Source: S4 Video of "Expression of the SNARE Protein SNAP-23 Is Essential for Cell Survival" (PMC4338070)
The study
The authors made mice whose only SNAP-23 comes from a floxed transgene (SNAP-23 fl/-), so that Cre recombinase can delete it in chosen cells. They ask what SNAP-23 does in lymphocytes and in cultured mouse embryonic fibroblasts (MEFs).

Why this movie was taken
It is a control for movies of MEFs infected with a GFP-Cre retrovirus. Here SNAP-23 fl/- MEFs (captioned line 75.1; a figure legend lists 75.1 as fl/+, so the clone label is uncertain) were mock-infected one day after plating, and moved to the microscope 4 days later. Single field, grey differential interference contrast (DIC), 20x objective, 37°C stage with CO2 and humidity control. In the series GFP (488 nm) would mark GFP-Cre cells; none was introduced here. Caption: one image every 20 min for 30 h; the 75 frames would span about 25 h at that interval, so exact timing is uncertain. No clock or scale bar; stated pixel size 0.44 µm (1024-pixel field, about 450 µm).

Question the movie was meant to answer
How do the shape, movement and number of these mock-infected MEFs behave over the imaging period?

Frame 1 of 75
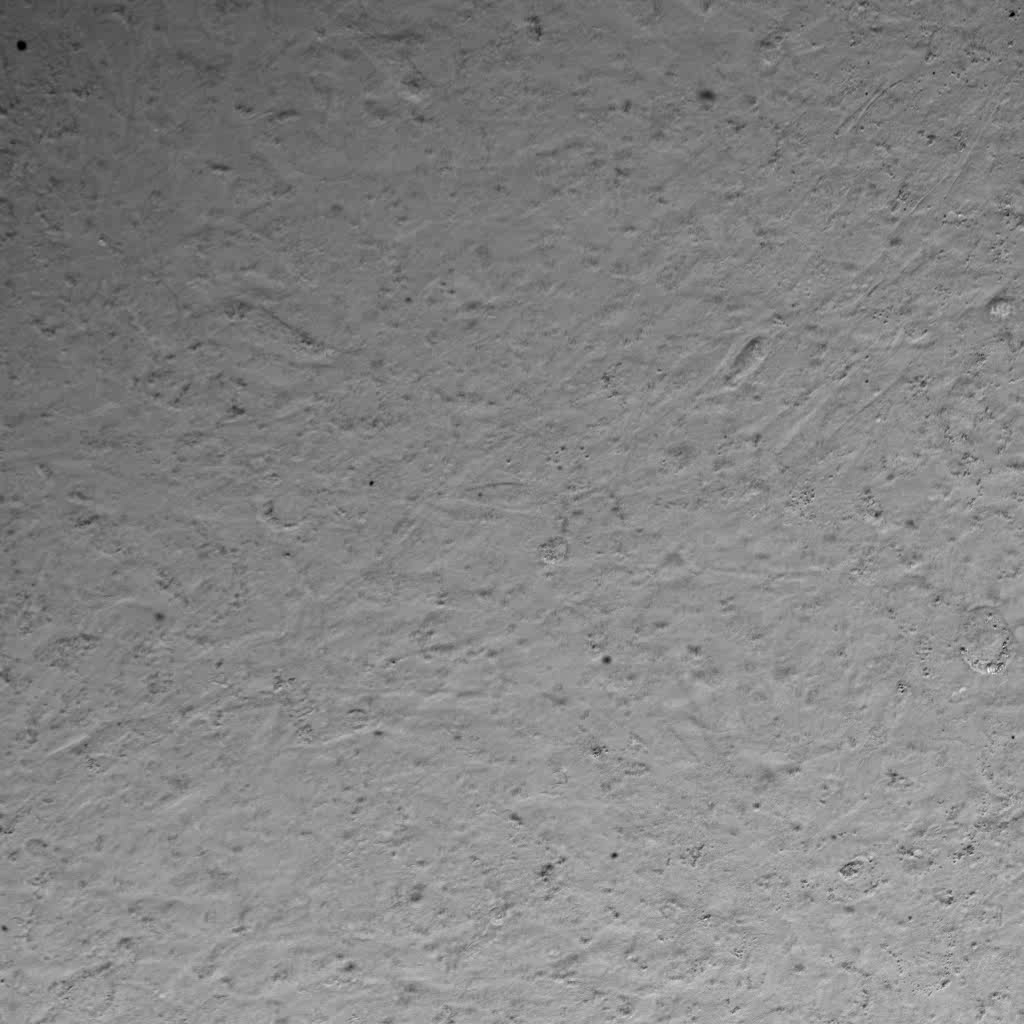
These fibroblasts form what looks like a nearly continuous, very flat sheet five days after plating, spread so thin that DIC, which shows gradients in optical thickness, barely picks out their borders. Clusters of granules scattered through the layer are probably vesicles, lysosomes and lipid droplets gathered around nuclei, and they locate cells better than the edges do. Toward the upper right, long parallel ridges suggest elongated cells, or their actin bundles, lying side by side, as crowded fibroblasts often do. Only a few cells stand up from the sheet, including a compact spindle-shaped one and a round, granular one near the right edge; that cell could be preparing to divide, loosening or dying, and one frame cannot say which.

SNAP-23 sits mainly on the plasma membrane, where it pairs with a syntaxin and a vesicle VAMP to drive membrane fusion. In other cells this delivers secreted cargo, receptors and new membrane to the surface, so it could support spreading, adhesion and survival. Without Cre, these mock-infected cells should keep their floxed SNAP-23 transgene, although the frame does not report the protein. The movie therefore asks how far crowding, culture and imaging alone alter cell shape, movement and number. I see no obvious bare gaps or widespread rounding at the start.

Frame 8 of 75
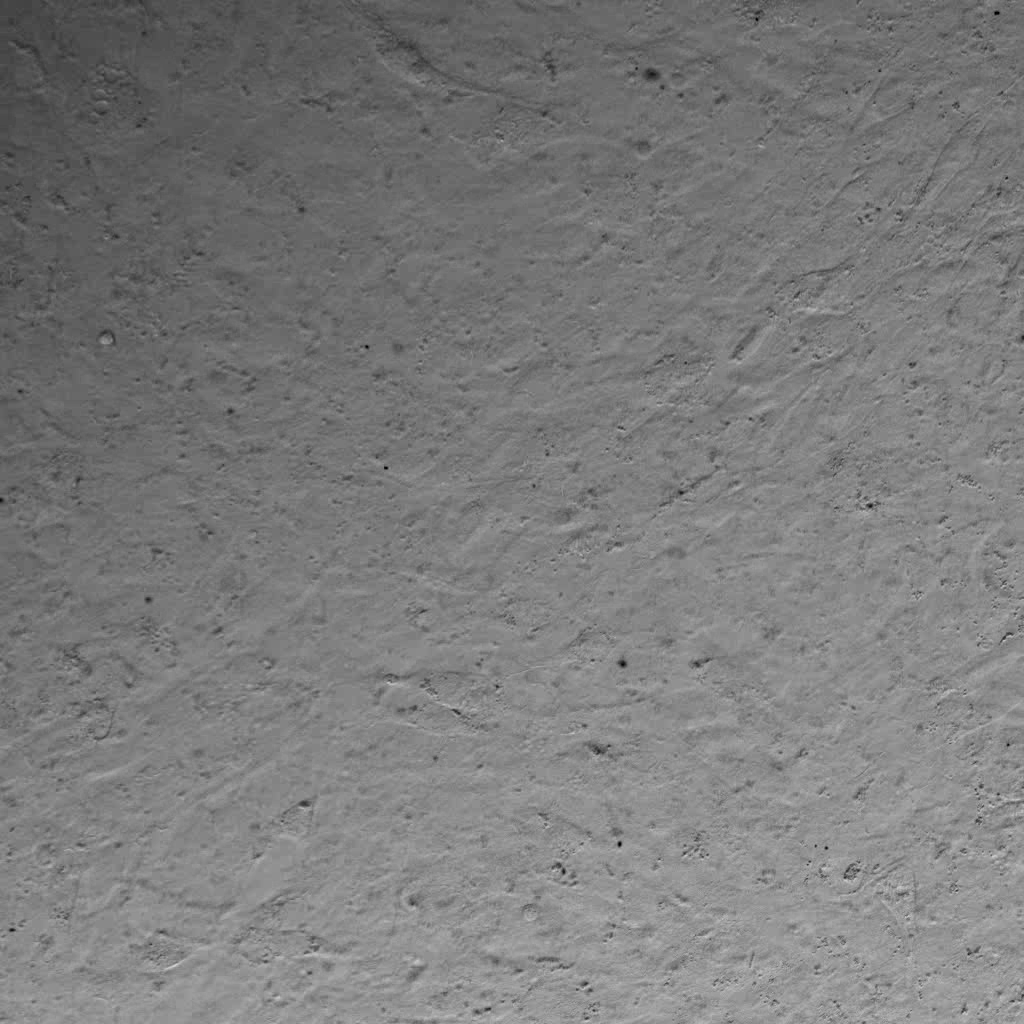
The fibroblasts keep remodelling within an intact sheet over roughly two to three hours: cells slide and reshape against their neighbours without opening obvious gaps. Granule clusters regroup across the layer, and one settles beside the compact spindle-shaped cell, which itself barely travels and looks slimmer. Just beyond that cell, curved ridges sharpen, probably the margins of neighbours being pushed up or ruffling as they move past. Near the top, another cell now shows a long, tapering process, as expected if actin and myosin are pulling a polarised cell forward while its rear still adheres.

The round, granular cell near the right edge soon loses its clear circular outline, while granules remain nearby. No daughter pair or fragments appear, so respreading is more likely than division or death, though a neighbour moving over it or a focus change could also hide it. I see no clear divisions or widespread rounding, so cell number has not obviously changed, but faint borders prevent a count.

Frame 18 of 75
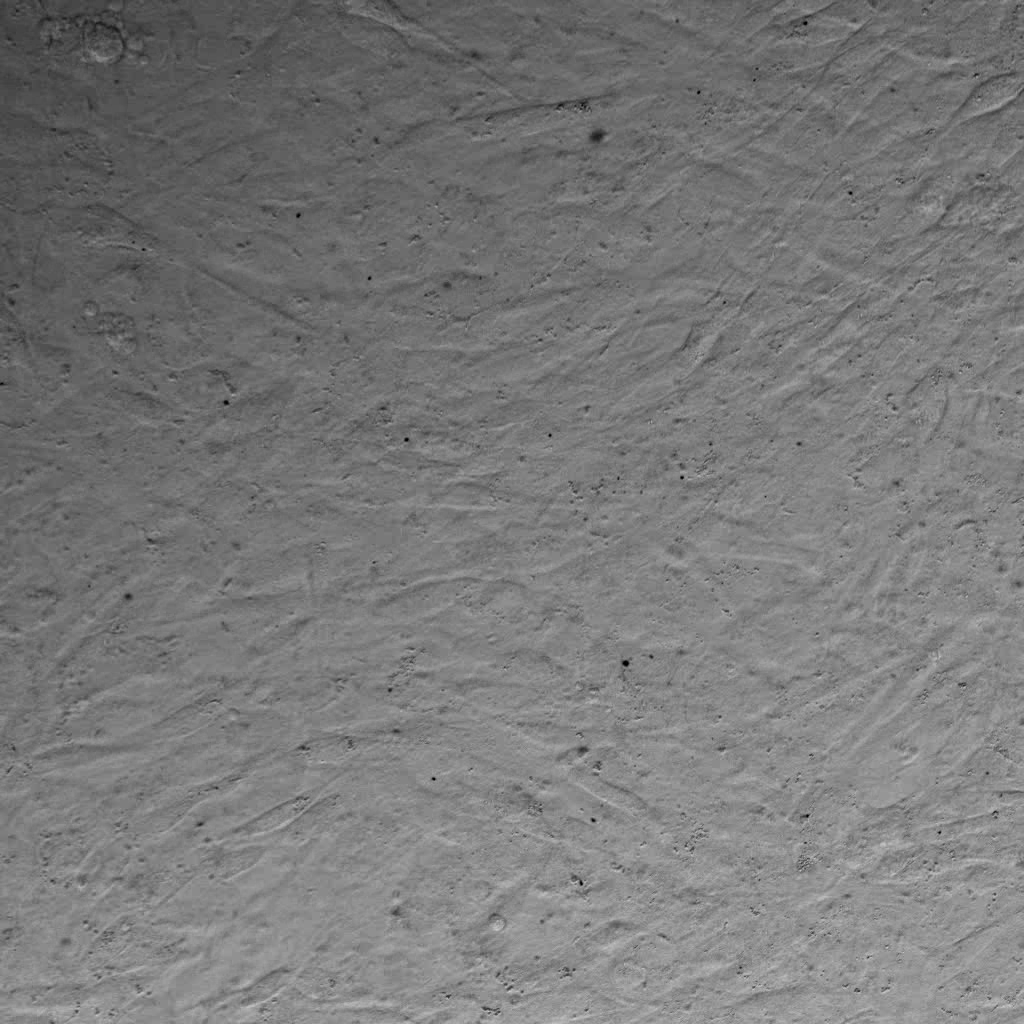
The fibroblasts' streams of elongated cells become easier to see over roughly three to four hours, while the sheet stays closed. Long ridges run through most of the layer, diagonal at the upper right and bending towards horizontal across the centre, but their regional axes stay within about ten degrees of those at the start. The cells were therefore probably already aligned by contact and drawn out by actomyosin tension, and now reshape within that pattern. Ridge contrast rises steadily by about a fifth; it also rises, though less, in a sister mock-infected field, so slow focus drift probably adds to any real thickening. Below the centre, one rod-like cell emerges beside a granule cluster and keeps its axis while becoming slimmer.

A few cells leave the spread state. At the upper left, an angular spread cell gives way to vigorous blebs within one interval and then to a sphere 15-20 µm wide ringed by blebs, as if its cortex contracted suddenly in stress or early death. A second cell lower on the left begins to bleb soon after. At the right, a cell draws in and stays round for about 40 minutes, then gives way to a granular patch; this could be mitotic rounding, but I cannot make out a daughter pair. Such bodies remain rare, with no sign of widespread loss.

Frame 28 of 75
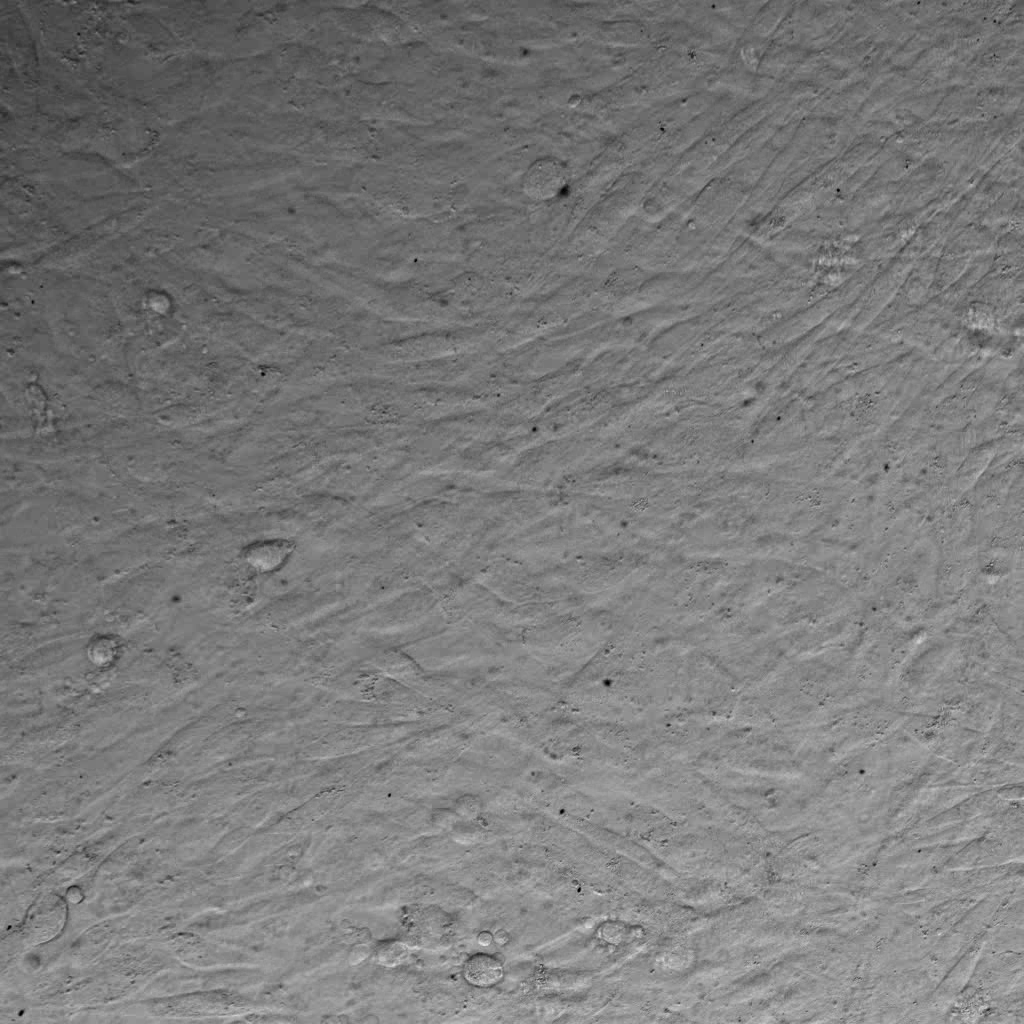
A minority of the fibroblasts now bleb, round up or stand above the sheet: one or two such bodies have become about a dozen over roughly three hours. Left of centre, two neighbouring cells show how. The first erupts in blebs within one interval and draws in over about an hour and a half to a compact teardrop; the second follows some 40 minutes later and ends as a compact sphere. Near the bottom, a third blebs beside small clear spheres that were already there, and rounds within about 20 minutes. Such sequences need a contracting actin cortex, and they suggest injured or dying cells more than mitosis. At the lower left, a smooth, balloon-like blister suggests membrane lifted from its cortex and swollen by internal pressure. The round body above the teardrop, which grew out of a blebbing cell, persists throughout, which is long for mitosis, and I see no clear daughter pairs. A slow focus change may reveal some bodies already on top, but these cells visibly transform in place.

The surrounding cells remain spread, their streams persist and no holes open, so any loss is scattered and neighbours probably cover it. With no Cre introduced, crowding, ageing medium or imaging stress are likelier causes than SNAP-23 deletion.

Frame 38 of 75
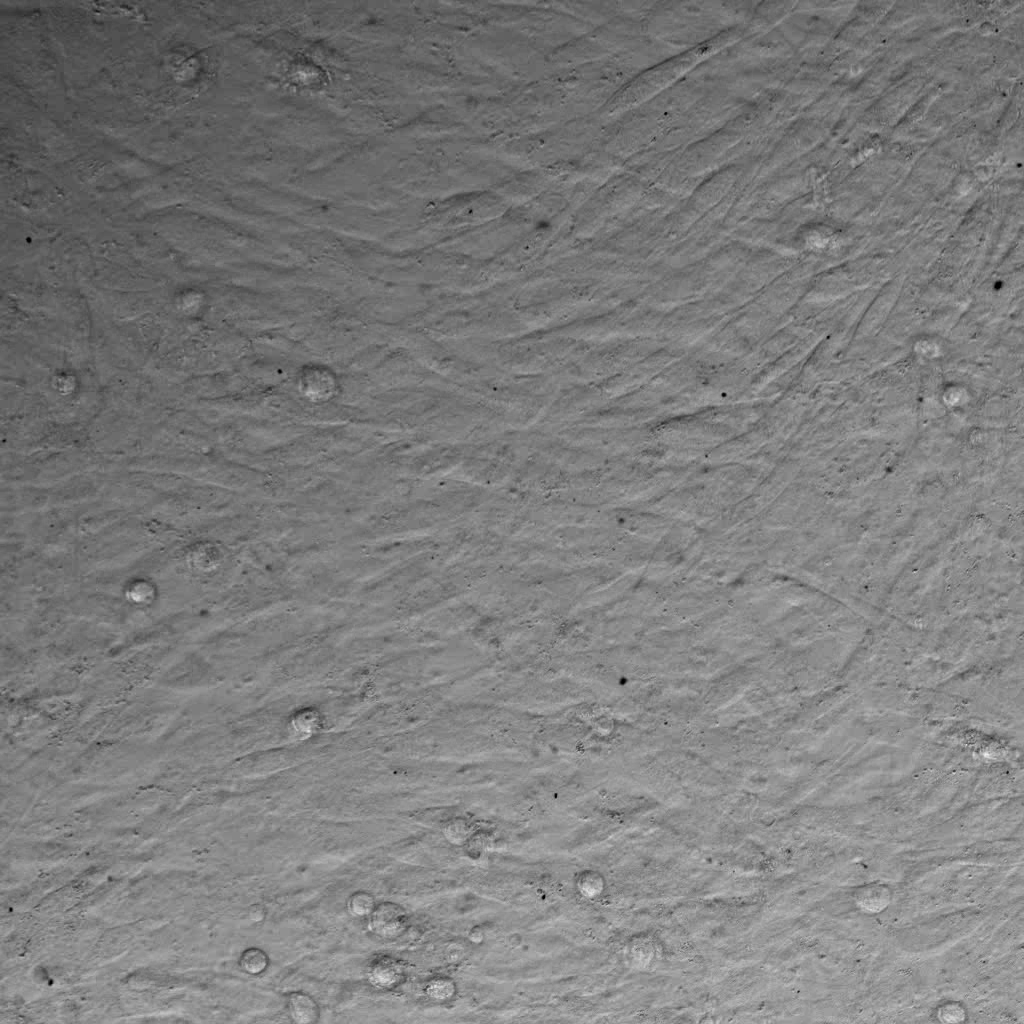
More fibroblasts are leaving the spread state: rounded or blebbing bodies roughly double to about twenty-five, most of the rise coming within the first two hours or so, and they are now scattered through the layer. Individual cells show a sequence. One below the centre goes from a faint patch to a cluster of vigorous blebs within an hour, then to a few smooth lobes. Another, to its upper left, blebs and then condenses into a compact sphere. Blebbing followed by shrinkage suggests apoptosis; in apoptotic MEFs, caspase-cleaved ROCK1 drives the actomyosin contraction that produces it (PMC8087448), but DIC alone cannot confirm that here. The balloon-like blister at the lower left disappears early, probably by collapsing or detaching.

The teardrop cell turns, becomes oval and then abruptly pales to a granular disc that keeps a round outline, so it looks more like a failing cell than a respreading one. Two unequal round bodies near the bottom touch, but I cannot trace them to one mother. The streams stay closed, so the loss of spread cells remains scattered, and neighbours probably fill the vacated space.

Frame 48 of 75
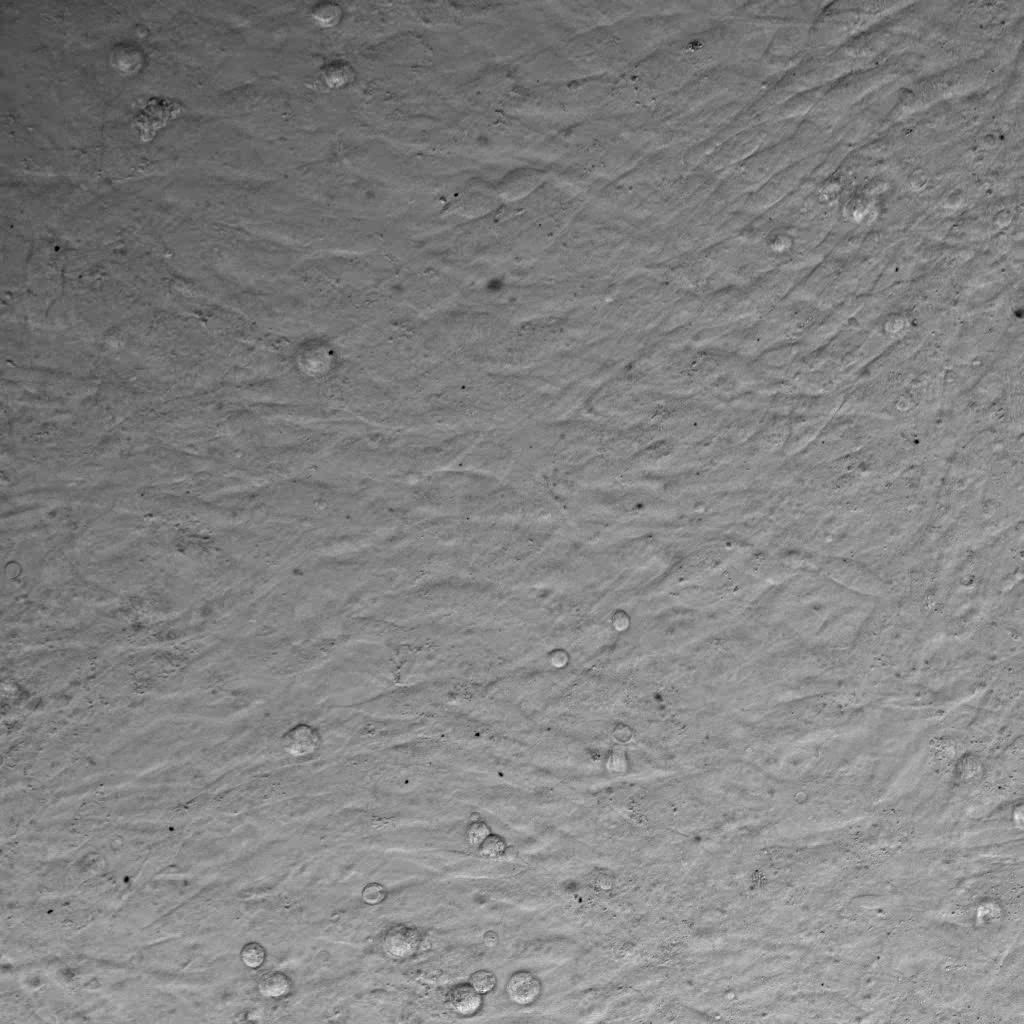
The dying or detaching fibroblasts stay at about twenty-five rounded bodies over three to four hours, because losses and new arrivals nearly balance. More than half appear to be the same bodies throughout, so a rounded cell can stand for hours before it fails. The cell that blebbed below the centre gathers into a granular sphere for an hour or more, then becomes a small clear vesicle with a pale lobe beside it, probably shed membrane next to a shrunken cell. A round neighbour below it holds its shape, then abruptly fades to a granular patch. Left of centre, a smooth balloon swells to about 20 µm, shrinks and vanishes within about an hour. At the upper left, a new irregular granular mass erupts. These sequences fit apoptotic blebbing followed, often much later, by membrane failure (secondary necrosis), though detachment or focus could explain some losses.

An irregular granular mass near the bottom resolves into two touching spheres. They do not respread, so a dying cell's lobes or two rounded cells seem likelier than daughters. The earlier unequal pair also separates without flattening, which argues against division. The sheet stays closed, so surviving neighbours probably still cover the losses; its softer ridges could reflect flatter cells or focus.

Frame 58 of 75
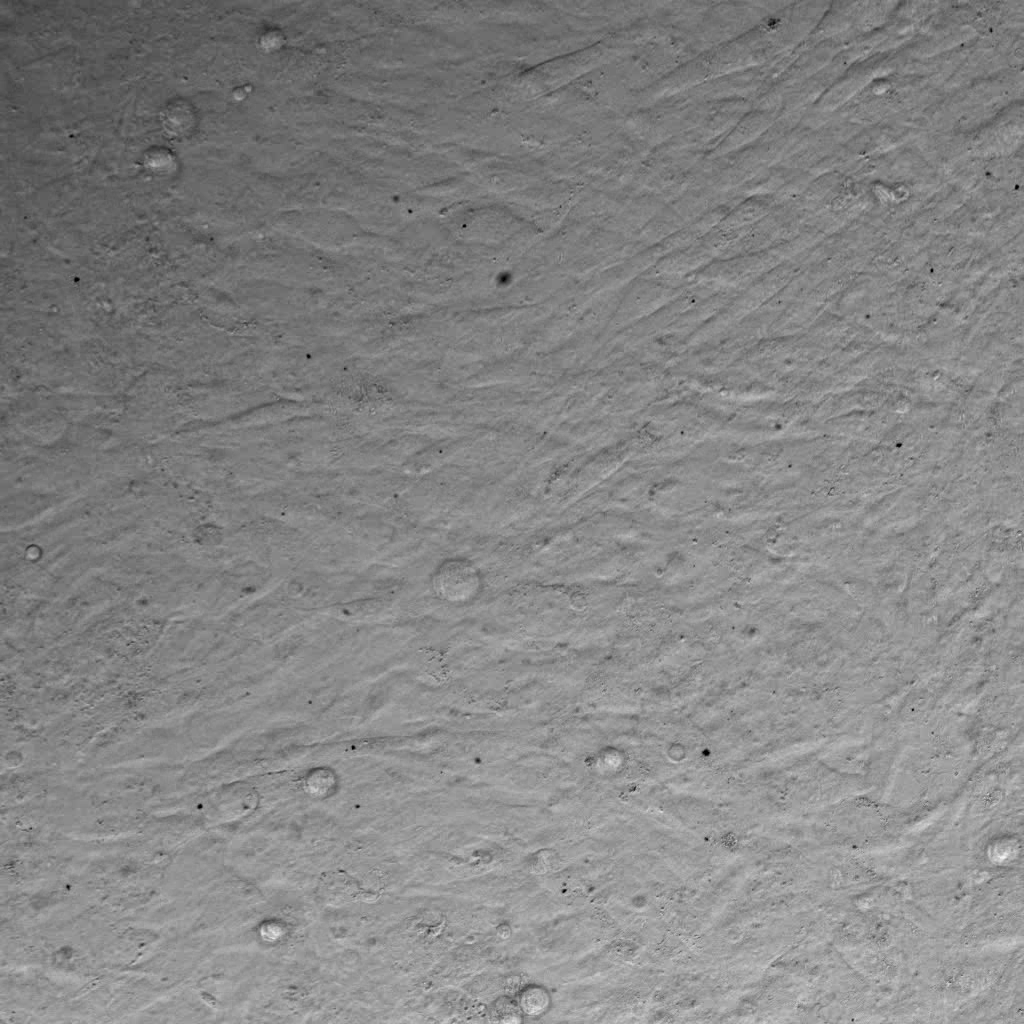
The fibroblast layer is now losing rounded or blebbing bodies faster than it produces them: over about three to four hours the count falls from about twenty-five to roughly a dozen, besides small vesicles. The touching pair below the centre drifts apart, then both spheres fade to faint patches, the second within about an hour of the first. As neither flattens, they are very unlikely to be daughters. The large granular body near the bottom also ends as a ragged patch. Membrane rupture or detachment would explain such abrupt losses. Neighbours may engulf remnants, as fibroblasts can elsewhere, though no uptake is visible and focus may hide some bodies.

New bodies still form, including a large, pale balloon near the centre, about 20 µm wide and probably swollen membrane. At the upper left, the irregular granular mass becomes round beside a drifting sphere. A granular sphere left of centre, formed by a cell that blebbed about eight hours earlier, persists throughout, so not every rounded cell breaks down quickly. The spread cells still form a closed sheet, suggesting that the losses remain limited.

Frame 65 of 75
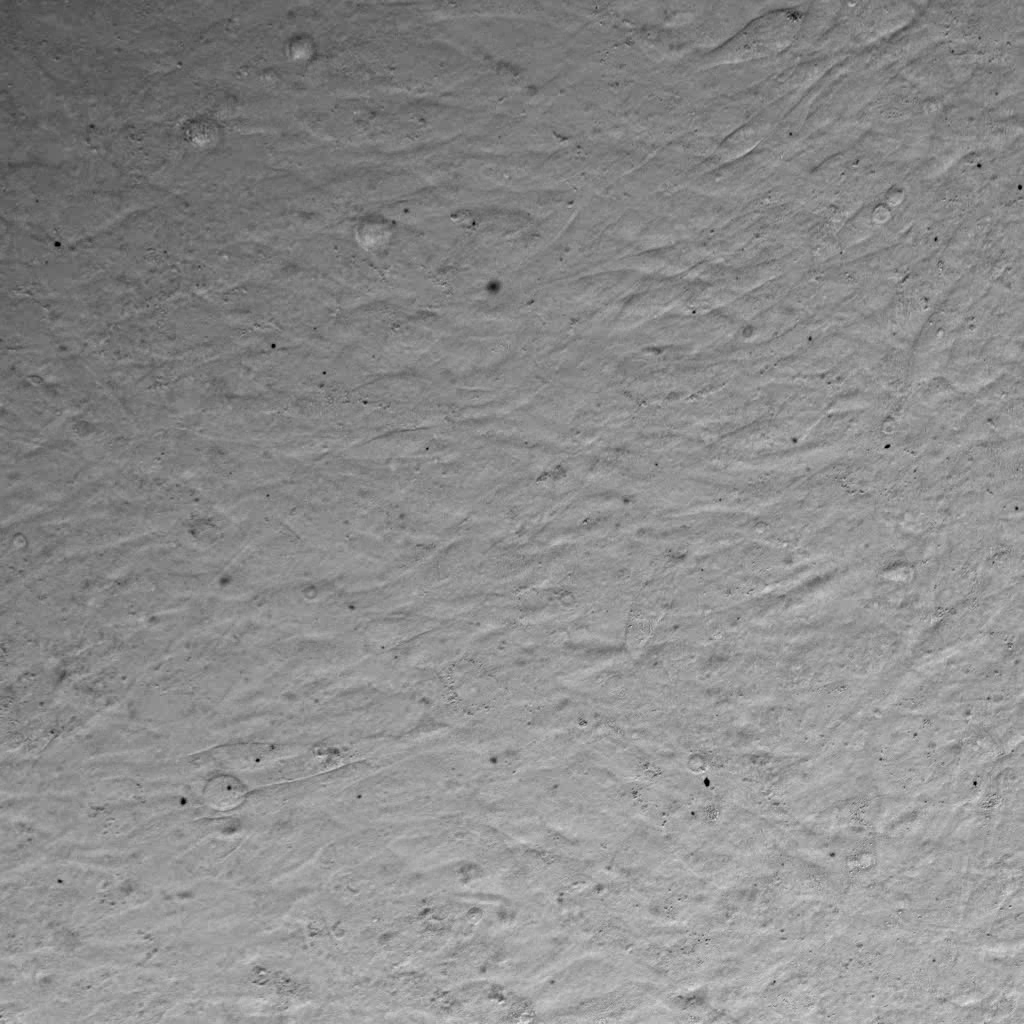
The fibroblasts that were rounding and dying are now breaking down much faster than others replace them: in a little over two hours, about a dozen bodies fall to four large ones and a few small vesicles. The losses are staggered, so a single focus shift cannot account for them. Below the centre, a sphere swells slightly, turns ragged and leaves a granular patch within about an hour. The pale balloon near the centre holds for 40 minutes, crumples into a smaller granular mass and then disappears, probably as its membrane fails. The long-lived granular sphere at the lower left, some ten hours after its cell blebbed, finally gives way to scattered granules in the last frame.

New bodies are few. A smooth one appears at the upper left within one interval, then becomes granular. At the lower left, a faint oval rounds into a clear, smooth-rimmed sphere nearly 20 µm wide, joined by a thin line to a neighbouring spindle-shaped outline; its empty-looking interior suggests a membrane blister rather than a whole rounded cell. No daughter pairs appear, yet the spread cells keep their streams and the sheet stays closed, so the loss looks like a limited wave involving a minority rather than progressive collapse.

